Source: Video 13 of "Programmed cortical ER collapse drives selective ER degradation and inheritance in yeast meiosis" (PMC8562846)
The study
The authors film live diploid budding yeast (SK1 strain) in sporulation medium as they go through meiosis, in which two rounds of chromosome segregation give four gamete nuclei inside one mother cell. They follow where the ER lies, at the cell edge (cortical) or around the nucleus (perinuclear), and test which proteins affect it.

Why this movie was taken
It shows a mutant lacking the two reticulons, Rtn1 and Rtn2, and the reticulon-like protein Yop1 (rtn1Δ rtn2Δ yop1Δ), which help curve ER membrane into tubules. Green is GFP-HDEL, marking the ER lumen; magenta is Htb1-mCherry, a histone marking chromatin. Single panel, wide-field epifluorescence, one image every 3 min for 4 h; the printed clock runs from 00:00 to 04:00 (hr:min). Scale bar 2 µm. Several cells are in view; no label marks the cell of interest, and not all cells need be at the same stage.

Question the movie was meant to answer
How do the shape and position of the ER change over time in a meiotic cell without these proteins?

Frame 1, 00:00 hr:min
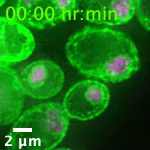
The ER of a yeast cell is one continuous membrane system, joining the nuclear envelope to cortical ER that proteins tether beneath the plasma membrane. GFP-HDEL fills its lumen. Reticulons and Yop1 wedge into the membrane and stabilise curved tubules and sheet edges. In vegetative yeast, losing all three shifts cortical ER from tubules toward sheets. The yeast nuclear envelope stays closed through both meiotic divisions, and the cell must distribute its ER between the four gametes and the mother-cell remnant that is later destroyed. The movie tests whether ER can still be remodelled and leave the cortex when these curvature proteins are missing.

The large oval cell still holds one broad, off-centre Htb1 chromatin mass, so it has not completed anaphase I. Its ER lines nearly the whole cortex as a thick, uneven, beaded band, and more lies around the nucleus. Cortical tethering therefore persists without the three proteins, although wide-field blur prevents sorting sheets from tubules. The dark interior is probably vacuole. The smaller round neighbour has a compact nucleus, a crisp perinuclear rim and a thin, even cortical line, so it is probably at another stage or not in meiosis. The intensely HDEL-bright cell without visible chromatin may be unhealthy.

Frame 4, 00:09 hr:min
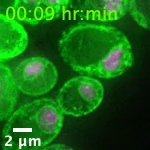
The large oval cell is still undivided and its ER is still cortical, while its nucleus changes shape quickly. Its Htb1 mass goes from rounded to wedge-shaped, then becomes elongated and uneven, and at 9 min it remains a single, slanted body between the probable vacuole and the cortex. Shape changes this fast have more than one possible source. In meiotic prophase, in other work, telomeres linked through the nuclear envelope to actin cables drag chromosomes and distort the nucleus. A short metaphase I spindle, or pressure from the vacuole, could also stretch it. With no spindle or actin marker, shape alone cannot place the cell in prophase rather than metaphase I. Nothing has separated, so this is not yet anaphase.

The cortical ER beads rearrange between time points while the band as a whole persists, so the network probably stays mobile without reticulons and Yop1. The lower, larger neighbour also has one nucleus, with patchy chromatin inside a now clearer perinuclear ER rim; a focus change could explain that clarity.

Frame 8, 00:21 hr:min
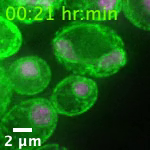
The large oval cell now goes through anaphase I. Its Htb1 mass is compact again at 12 min, stretches along the dark interior by 15 min, becomes two lobes joined by a thinner waist at 18 min, and by 21 min lies as two masses about 6 µm apart at opposite ends. An elongating spindle inside a closed nuclear envelope is the likely driver, pulling homologous chromosomes apart within about 6 min. The curved path suggests that the nucleus bends around the vacuole. With anaphase this close, the slanted shape at 9 min was probably metaphase I chromatin on an early spindle.

HDEL-labelled membrane accompanies both chromatin masses, and a strand persists between them. In other work the yeast nuclear envelope stays continuous until four nuclei form after meiosis II (PMC6711709), so these are probably two lobes of one nucleus and the strand could be the envelope joining them, though cytoplasmic ER is possible. Much of the ER remains cortical, though it looks more strand-like, and curved inner strands appear transiently beside the vacuole at 15–18 min; focus could contribute. Thus the cell can segregate its homologues without these curvature proteins, and without wholesale ER withdrawal. Neighbours with visible chromatin keep single nuclei.

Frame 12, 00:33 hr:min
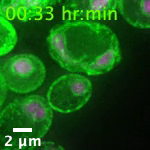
The large oval cell has finished separating its homologues and now appears to sit between the two divisions. Its two Htb1 masses stay between 5.5 and 6 µm apart at opposite ends, and neither has split. They are not fully separate: by 33 min the left chromatin trails a tail beneath the probable vacuole and a thin Htb1-labelled line reaches toward the right mass, well above the signal elsewhere in the cell. This fits one undivided, dumbbell-shaped nucleus, with histone or trailing chromatin in the neck between its lobes. Probably the meiosis I spindle is coming apart and the spindle poles are duplicating for meiosis II. Both lobes are narrow at 33 min, which could be confinement by the vacuole or early spindle II assembly.

HDEL-labelled ER still follows most of the cortex as irregular strands and clumps, with more around the nuclear lobes and along the vacuole. Inner strands shift from one time point to the next, so the network remains dynamic, but anaphase I has not triggered wholesale ER detachment in this mutant cell.

The lower, larger neighbour keeps one nucleus, but its chromatin changes from round to slanted and patchy, perhaps prophase movement or an early spindle.

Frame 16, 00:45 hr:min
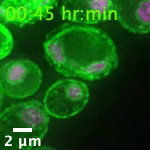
The large oval cell is still between the divisions, or assembling its meiosis II spindles: 24 min after its homologues separated, each end still holds one Htb1 mass. The two masses remain the lobes of a single nucleus, since a thin Htb1-labelled bridge still runs between them beneath the probable vacuole. The right lobe is compact at 39 min, then elongates along the vacuole, which fits early spindle II or simple squeezing. An HDEL-labelled strand briefly runs lengthwise over the left chromatin at 39–42 min, making it look split. By 45 min it is one broad mass again, so this was probably overlying ER or a nuclear envelope fold, not anaphase II.

The ER is now partly reorganising. Along the upper left, a smooth, bright strand follows the vacuole from 39 min, leaving a fainter line at the cell edge, and HDEL signal along the cortex as a whole starts to decline. Some ER may be bundling or peeling inward, though focus could contribute. Elsewhere it stays cortical, so there is no general collapse.

The lower, larger neighbour's chromatin alternates between round-patchy and slanted without dividing, favouring prophase movement over an early spindle.

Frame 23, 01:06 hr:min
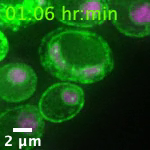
The large oval cell is probably preparing for or entering meiosis II, but anaphase II is not evident. The left Htb1 mass is broad at 54 min, then becomes uneven at 60 min, with a strong upper part and a fainter lower one. By 63–66 min it is a narrow, beaded body curving along the probable vacuole. The right mass also lies stretched along it, and faint Htb1 signal still joins the two, so they remain lobes of one nucleus. Meiosis II spindles forming in each lobe could draw out the chromatin this way, but vacuolar confinement remains possible, since neither mass has cleanly split.

The ER shifts further inward in places. At the left end, strands and clumps build up around the nuclear lobe, and by 66 min only a faint, beaded HDEL line remains at the cell edge, separated from the brighter inner ER. This strengthens the case for local detachment without reticulons and Yop1, though focus may contribute. Cortical ER persists elsewhere, so withdrawal is incomplete. Neighbours with visible chromatin keep single nuclei.

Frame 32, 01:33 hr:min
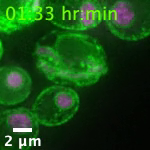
The large oval cell now enters anaphase II, with two elongating bodies of chromatin. The right lobe lengthens from 1:12, and by 1:27 it is a thin strip beneath the probable vacuole, more than 5 µm long, reaching both ends of the cell. The lower-left Htb1 body is the far end of this strip rather than a separate nucleus. The left lobe spreads from 1:18, toward the cell edge on one side and across the vacuole on the other, and by 1:33 it forms a second, fainter strand above the first. The paler upper limb at the right end is probably its other tip. Two long, roughly parallel meiosis II spindles inside one nucleus best explain this, each pulling sister chromatids to opposite ends of the cell. The tips are still joined, so four nuclei are not yet present.

The ER gathers more tightly around the chromatin as dense strands and clumps. The upper-left cortex keeps only a faint, beaded HDEL line across an ER-poor gap, which persists across time points and so strengthens the case for local withdrawal, while beaded ER still lines the top and right cortex. In wild-type meiosis, cortical ER moves toward the nucleus between the first and second divisions (PMC6711709); this mutant cell does so too, though withdrawal is incomplete so far.

The round neighbour's cortical ER becomes patchier, perhaps through focus, while its nucleus stays single.

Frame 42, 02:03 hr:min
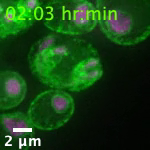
The large oval cell completes anaphase II and then appears to divide its nucleus. Two Htb1 bodies lie at each end by 1:48, but the chromatin strip beneath the probable vacuole still connects the ends until about 2:00. By 2:03 its middle has fallen to background, leaving tails on the nuclei, so four gamete nuclei have probably pinched off about 15 min after the chromosomes reached the ends. Because the strip spanned the cell, each spindle probably sent one product to each end, so neighbours need not be sisters. The bodies compact, and from 1:51 the left pair starts gliding along the vacuole toward the right pair, closing the gap along the cell from about 6 to 4.7 µm.

The ER mass now concentrates around these nuclei: it wraps the right pair and fills the cytoplasm below the left pair. The strand over the vacuole disappears and the upper cortex thins to scattered HDEL beads. ER can therefore leave much of the cortex without reticulons and Yop1. In this cell the loss has been spread over more than an hour, but the patches left behind need not reflect the mutation, because wild-type cells filmed in the same study also keep cortical patches. Prospore membranes are probably enclosing the nuclei, but are unmarked.

The HDEL-bright cell at the upper left, a different one from the bright cell without visible chromatin at the start, now shows at least two compact Htb1 bodies, so it may be finishing or past meiosis.

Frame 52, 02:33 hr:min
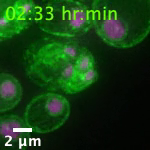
The large oval cell gathers its four gamete nuclei at one end. The left pair continues its glide along the probable vacuole, covering about 2 µm between 2:03 and 2:12, and by 2:18 all four Htb1 bodies lie on that side, where they stay compact and grow more evenly spaced by 2:24. The faint tails behind the nuclei shrink during this move. Loss of the anaphase II spindles may have freed the nuclei, and growing prospore membranes or pressure from the vacuole could pack them together; none of these is marked.

The ER does not all follow. Dense HDEL-labelled ER surrounds the right-hand nuclei, but the left pair leaves much of its neighbouring ER behind as a broad, tangled mass over the vacuole. By 2:33 this mass is dimmer and more diffuse, through dispersal or focus. In wild-type cells, ER outside the gametes is later destroyed with the mother-cell remnant, a possible fate here. Scattered beads persist at the cell edge; wild-type cells keep some too, so they are not by themselves a mutant defect.

The neighbours with single nuclei keep their cortical ER, so its loss accompanies this cell's meiotic progress.

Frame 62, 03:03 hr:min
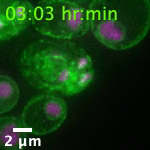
The large oval cell is probably packaging its gametes, but one nucleus leaves the cluster. Between 2:33 and 2:45 the upper nucleus slides back along the probable vacuole by about 1.3 µm, then stays there as a flattened, curved Htb1 streak. Its peak signal falls to about half and fluctuates rather than declining steadily, so it is probably pressed against the vacuole and partly out of focus rather than being lost. The even four-nucleus packing I described was therefore temporary. The other three stay together, and the right-hand pair grows brighter from about 2:45 while a neighbour's undivided nucleus slowly dims, consistent with chromatin compaction in maturing gametes or with better focus.

Dense HDEL-labelled ER remains between these three nuclei, where it could be inherited, but prospore membranes are unmarked. The ER over the vacuole alternates between strands and diffuse haze without steadily fading, so its earlier dimming was probably focus rather than dispersal, and mother-cell destruction is not evident. Beads still dot the left cortex an hour after anaphase II, so some cortical ER looks set to stay, as it also does in wild-type cells.

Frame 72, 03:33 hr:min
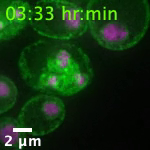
The large oval cell abruptly rearranges its inner ER and gamete nuclei into one compact, central mass. Until 3:18, HDEL-labelled ER stays divided between the haze over the probable vacuole and the dense mass by the right-hand nuclei. The largest change comes within one 3 min step: by 3:21 one right-hand nucleus has shifted about 1.4 µm toward the cell middle, by 3:24 the ER is a single bright mass, and four Htb1 bodies can be made out at 3:27, so the faint nucleus was not lost; two overlap at 3:33. The neighbours change little and the cell's outline stays put, which argues for real internal movement. The cortical strands change in the same step, however, so the cell may also have rolled. In wild-type movies of the same study, gametes regroup within 10 min about an hour after anaphase II, in one cell as marked prospore membranes go from elongated to round. Prospore membranes are known to round up as they close (PMC10890087), so gamete closure is the likeliest cause here, though no membrane or vacuole marker is present.

An ER-poor zone now exposes the cortical ER left behind: broken, beaded strands still line much of the cell edge. The inner HDEL signal remains bright, so wholesale ER destruction is not evident. The clearly visible gamete nuclei stay as bright as or brighter than an hour earlier, which still allows chromatin compaction.

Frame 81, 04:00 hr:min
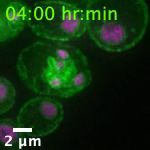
The large oval cell keeps its gathered inner ER as one compact mass for the last half hour, with its four gamete nuclei in and around it. The upper two nuclei, overlapping at 3:33, separate by 3:42, overlap again at 3:54 and are distinct at 4:00, so they still shift within the cluster. HDEL-labelled ER also keeps reshaping: a loop beside the lower-left nucleus is clear from 3:36 to 3:48, and another fold stands beside the upper pair at 4:00. These could be ER sheets seen edge-on or ER lining young gametes, but prospore membranes are unmarked.

Broken, beaded ER still follows the cortex, including a doubled strand at the left. Roughly two hours after anaphase II, this mutant cell has therefore moved much of its ER inward while leaving some at the cortex. Wild-type cells of the study also end with cortical patches, so this residue alone does not show a failure to clear. With the dark compartment and HDEL strands persisting, there is no sign that the vacuole has broken open. The single-nucleus neighbours retain cortical ER. One cell cannot establish how typical this is.

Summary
The ER of a yeast cell joins the nuclear envelope to cortical ER tethered under the plasma membrane, and meiosis must divide it between four gametes and a mother-cell remnant. In this cell, lacking reticulons and Yop1, GFP-HDEL lines the cortex and nucleus at 0:00. Anaphase I draws the chromatin into two lobes about 6 µm apart by 0:21, presumably on an elongating spindle, while the ER stays largely cortical. Faint Htb1 signal bridging the lobes fits a nucleus that remains undivided. From 0:39 ER strands shift inward along the probable vacuole and cortical HDEL starts to decline. Anaphase II stretches two strips of chromatin along the cell from about 1:18. Two Htb1 bodies lie at each end by 1:48, and the last strip is gone by 2:03, so four nuclei have probably separated. ER thickens around them, leaving a beaded cortex. The left pair glides to the other end by 2:18. Inner ER stays divided until 3:18, then forms one compact mass by 3:24 that persists to 4:00 with the nuclei in and around it. The single-nucleus neighbours keep their cortical ER, so redistribution accompanies meiotic progress. Gamete membranes and the vacuole were not marked.

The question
The movie answers this partly. Cortical ER persists through anaphase I (0:33), withdraws unevenly around anaphase II (1:33), surrounds the gamete nuclei unevenly (2:33), and ends as a compact central mass with beaded strands at the cell edge (4:00). HDEL density at the cell edge, relative to the whole cell, falls from about 1.1 to 0.75 between 0:45 and 2:15, then changes little. ER can therefore leave the cortex and gather without these proteins. In this cell the loss takes about 90 min, but a second mutant cell in a companion movie makes a similar drop in about 30 min around anaphase II, so slowness is not established as a mutant trait. Residual cortical beads are not specific either: wild-type companion cells keep them, and one ends with similar edge density. Only one cell is followed here, so any defect must be judged from many cells, and wide-field blur hides whether the residual ER is sheet or tubule.

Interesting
1. Inner ER and gamete nuclei regroup within about 6 min (3:18–3:24), 75–90 min after four chromatin bodies appear. Gametes in wild-type companion movies regroup within 10 min about an hour after anaphase II, once with marked prospore membranes turning round. Rounding at membrane closure is the likeliest cause, although the cortical strands change at the same moment, so the cell may also have rolled. I am confident of the change, moderately of the cause. A prospore-membrane marker and z-stacks would test it.

2. The left nuclei glide along the probable vacuole to join the right pair (1:51–2:18), starting while the chromatin strip is thinning, and one later slides back about 1.3 µm and flattens (2:33–2:45). Nuclei may lose their anchorage as the spindle and nuclear bridge disappear, before gamete membranes close. I am confident of the movement, not the reason. Spindle and prospore-membrane markers, compared with wild type, would test it.

3. The HDEL-bright neighbour at the upper left holds clumped ER and at least two chromatin bodies at 2:33, but a dimmer, diffuse HDEL signal at 4:00. This could mean ER breakdown as the mother-cell vacuole lyses, or defocus, bleaching or death. My confidence is low because the cell is cut by the frame edge. A vacuole marker and a vacuolar-protease mutant would help.

